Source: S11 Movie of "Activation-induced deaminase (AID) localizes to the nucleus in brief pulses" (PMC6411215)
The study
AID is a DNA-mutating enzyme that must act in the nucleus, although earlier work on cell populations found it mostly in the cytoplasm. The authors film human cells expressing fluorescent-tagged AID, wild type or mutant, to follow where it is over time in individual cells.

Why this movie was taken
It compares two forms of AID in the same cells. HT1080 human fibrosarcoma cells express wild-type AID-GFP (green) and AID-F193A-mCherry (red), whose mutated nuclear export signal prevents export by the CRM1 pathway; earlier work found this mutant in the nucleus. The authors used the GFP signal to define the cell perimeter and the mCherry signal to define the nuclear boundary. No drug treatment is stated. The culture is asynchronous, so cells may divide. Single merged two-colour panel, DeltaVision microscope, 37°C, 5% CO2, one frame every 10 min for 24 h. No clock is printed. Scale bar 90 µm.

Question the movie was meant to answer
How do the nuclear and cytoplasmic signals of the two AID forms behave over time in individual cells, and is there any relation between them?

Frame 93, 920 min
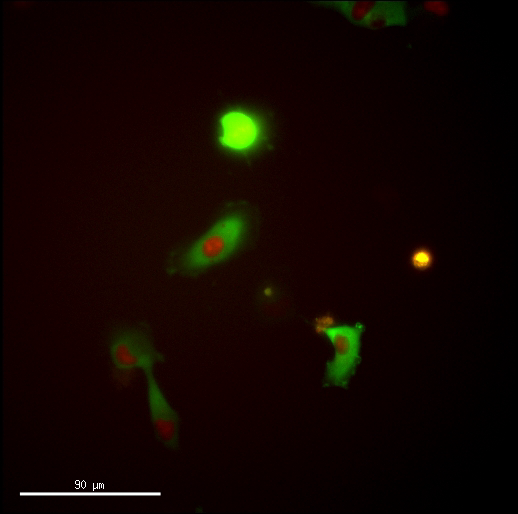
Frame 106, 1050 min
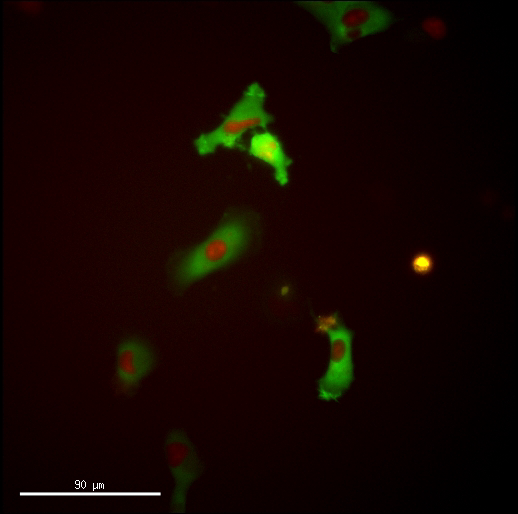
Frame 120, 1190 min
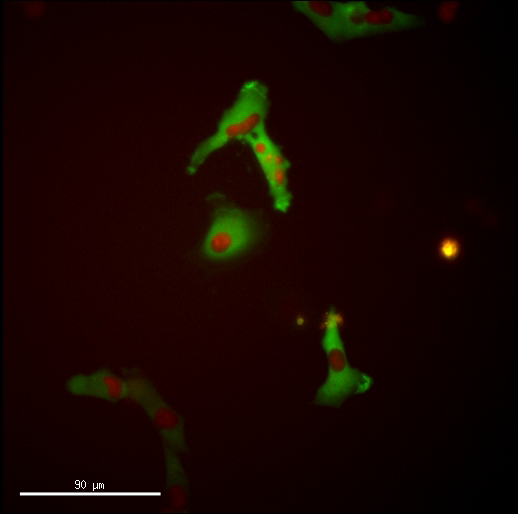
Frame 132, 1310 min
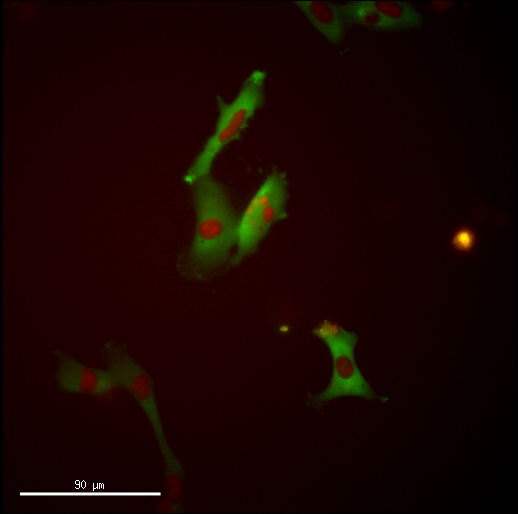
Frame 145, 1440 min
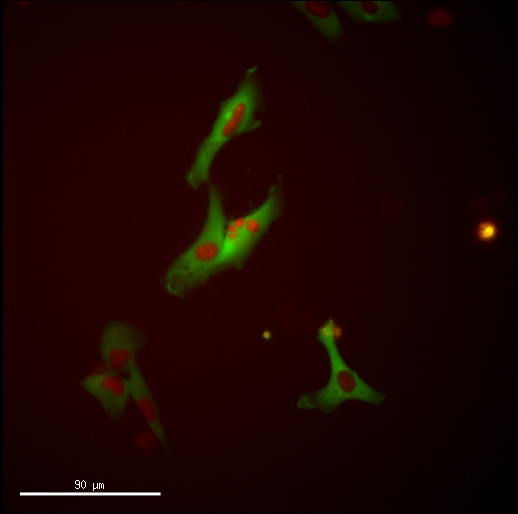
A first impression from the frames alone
Separate nuclear bodies in one cytoplasm lose and regain AID exclusion at different times. Seen: one round body stays clear of AID-GFP while the far body loses exclusion from 1100 to 1180-1190. The lower body then admits AID-GFP at 1220-1250, excludes it at 1260, loses exclusion at 1270 and clears by 1300. Inference: bodies sharing one cytoplasm see the same CRM1, Ran and AID supply, so asynchrony argues for a local envelope property rather than a cell-wide transport signal. It is an internal control for the whole-nucleus exchanges in the sister. Repeated recovery is also unexpected, because micronuclei are reported mostly to rupture irreversibly. Overlying cytoplasm in widefield could account for part of it.

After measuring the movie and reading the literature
Nuclei sharing one cell can leak separately
In two cells that each held several nuclear bodies, one body could exchange its contents with the cytoplasm while a neighbour stayed closed, which suggests local breaks in that body's membrane, although no membrane marker was filmed and in one of the cells the bodies usually changed together.

No envelope marker or inert reporter was filmed, so any claim of rupture here is inference. What can be tested is whether the nuclear mutant leaves a body as the cytoplasmic wild type enters it, and whether neighbouring bodies do the same.

After a long, faulty division the large cell yields a daughter with several nuclear bodies in one cytoplasm. I followed three. Two events pass the test. At frame 123 the large lower body loses red (144 to 86), its green rises (82 to 138), and distant cytoplasmic red rises from 8.7 to 13.3, while the round upper body and a small body keep their red. At frame 130 the round body empties, which the first reader missed: red 123 to 44, green from half to 1.5 times its surroundings, a red plume beside it. The lower and small bodies do not lose red then. A neighbouring single nucleus stays excluded. So in 2 of 2 clean events the other tracked bodies held.

Much of the rest does not pass. The small body's green wanders over steady red. The lower body at 111-113 and 127-129 changes in green without matching red, so cytoplasm above or below it is the simpler reading. The rapid repeated recoveries are not established; one loss and slow recovery of the lower body is.

S10 gives one more cell. At frame 111 its right body fills (0.29 to 0.60) while the left stays at 0.33; the left fills a frame later. The red loss there is small (82 to 70). The count also cuts the other way: in the frames viewed, five of six episodes in that cell look joint. A thin bridge joins the bodies during one of them, but one bridge cannot support a rule, and a contraction of the whole cell could open both bodies.

Local rupture with resealing, known in cancer-cell nuclei, remains the best account of the clean events. A cell-wide transport change alone does not explain one body emptying beside closed neighbours, but a cell-wide trigger acting on unequal bodies might.

The paper plots the opposite exchange in this cell's sister, and the S10 cell as one signal. It mentions passive diffusion, not rupture, and does not compare bodies. What is left as new is a case: bodies in one cytoplasm used as an internal control on AID entry, in two cells. Ordinary single-nucleus pulses were not tested.

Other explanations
1. Cytoplasm above or below the body (widefield). Cannot explain red leaving A at 130 or E at 123; about 10% there. Probably explains much of B and of E at 111-113 and 127-129 (about 70%), where red does not follow.
2. Cell-wide change in CRM1, Ran or AID supply. Against: A and B unchanged at E's event, E and B not losing red at A's. For: 5 of 6 joint S10 episodes. About 5-10% as sole cause of the clean events.
3. Cell-wide trigger, such as contraction, acting on bodies of unequal strength. Fits joint and staggered S10 episodes together; compatible with rupture, and not tested.
4. Local transport failure without a hole. Would usually dissipate red more slowly; not excluded at 10-min sampling. About 15%.
5. Tracking error or overlap. Possible for E at 112-114; not for A, isolated before 130.
6. Drift, focus, bleaching, duplicate frames: no near-identical consecutive frames, neighbour nucleus stays excluded. Unlikely.

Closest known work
PMC11445188 (opened at passages), nearest opened: rupture recurs in primary nuclei of stressed and cancer cells and is repaired; micronuclear rupture is generally irreversible. Same: proposed mechanism. Left as new: two-colour AID exchange occurring in one body while others in the same cytoplasm hold, and recovery of one such body. This is an added case, not a new mechanism.
PMC3342953, Vargas et al. 2012 (not opened; title in the reference list): transient envelope rupture in interphase of human cancer cells.
PMC8657813, PMC6465242 (abstract openings only): ESCRT repair of nuclei and micronuclei. PMC8080619, PMC8605325 (abstract openings only): micronucleus rupture, with timing set by the trapped chromosome, which predicts asynchrony.
One search linking AID with rupture found no such paper.

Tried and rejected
Every green loss as entry: rejected for B and for E at 111-113 and 127-129, no matching red. A as an always-intact control: rejected, it empties at 130. Strict independence of bodies: rejected, 5 of 6 S10 episodes look joint. 'Bridged bodies leak together, separate ones alone': withdrawn, 1 bridge only and later joint episodes. S10 frame 34 as a solo event: withdrawn, the lower body also lost red. First neighbour control mis-seeded and redone. One read used a wrong id.

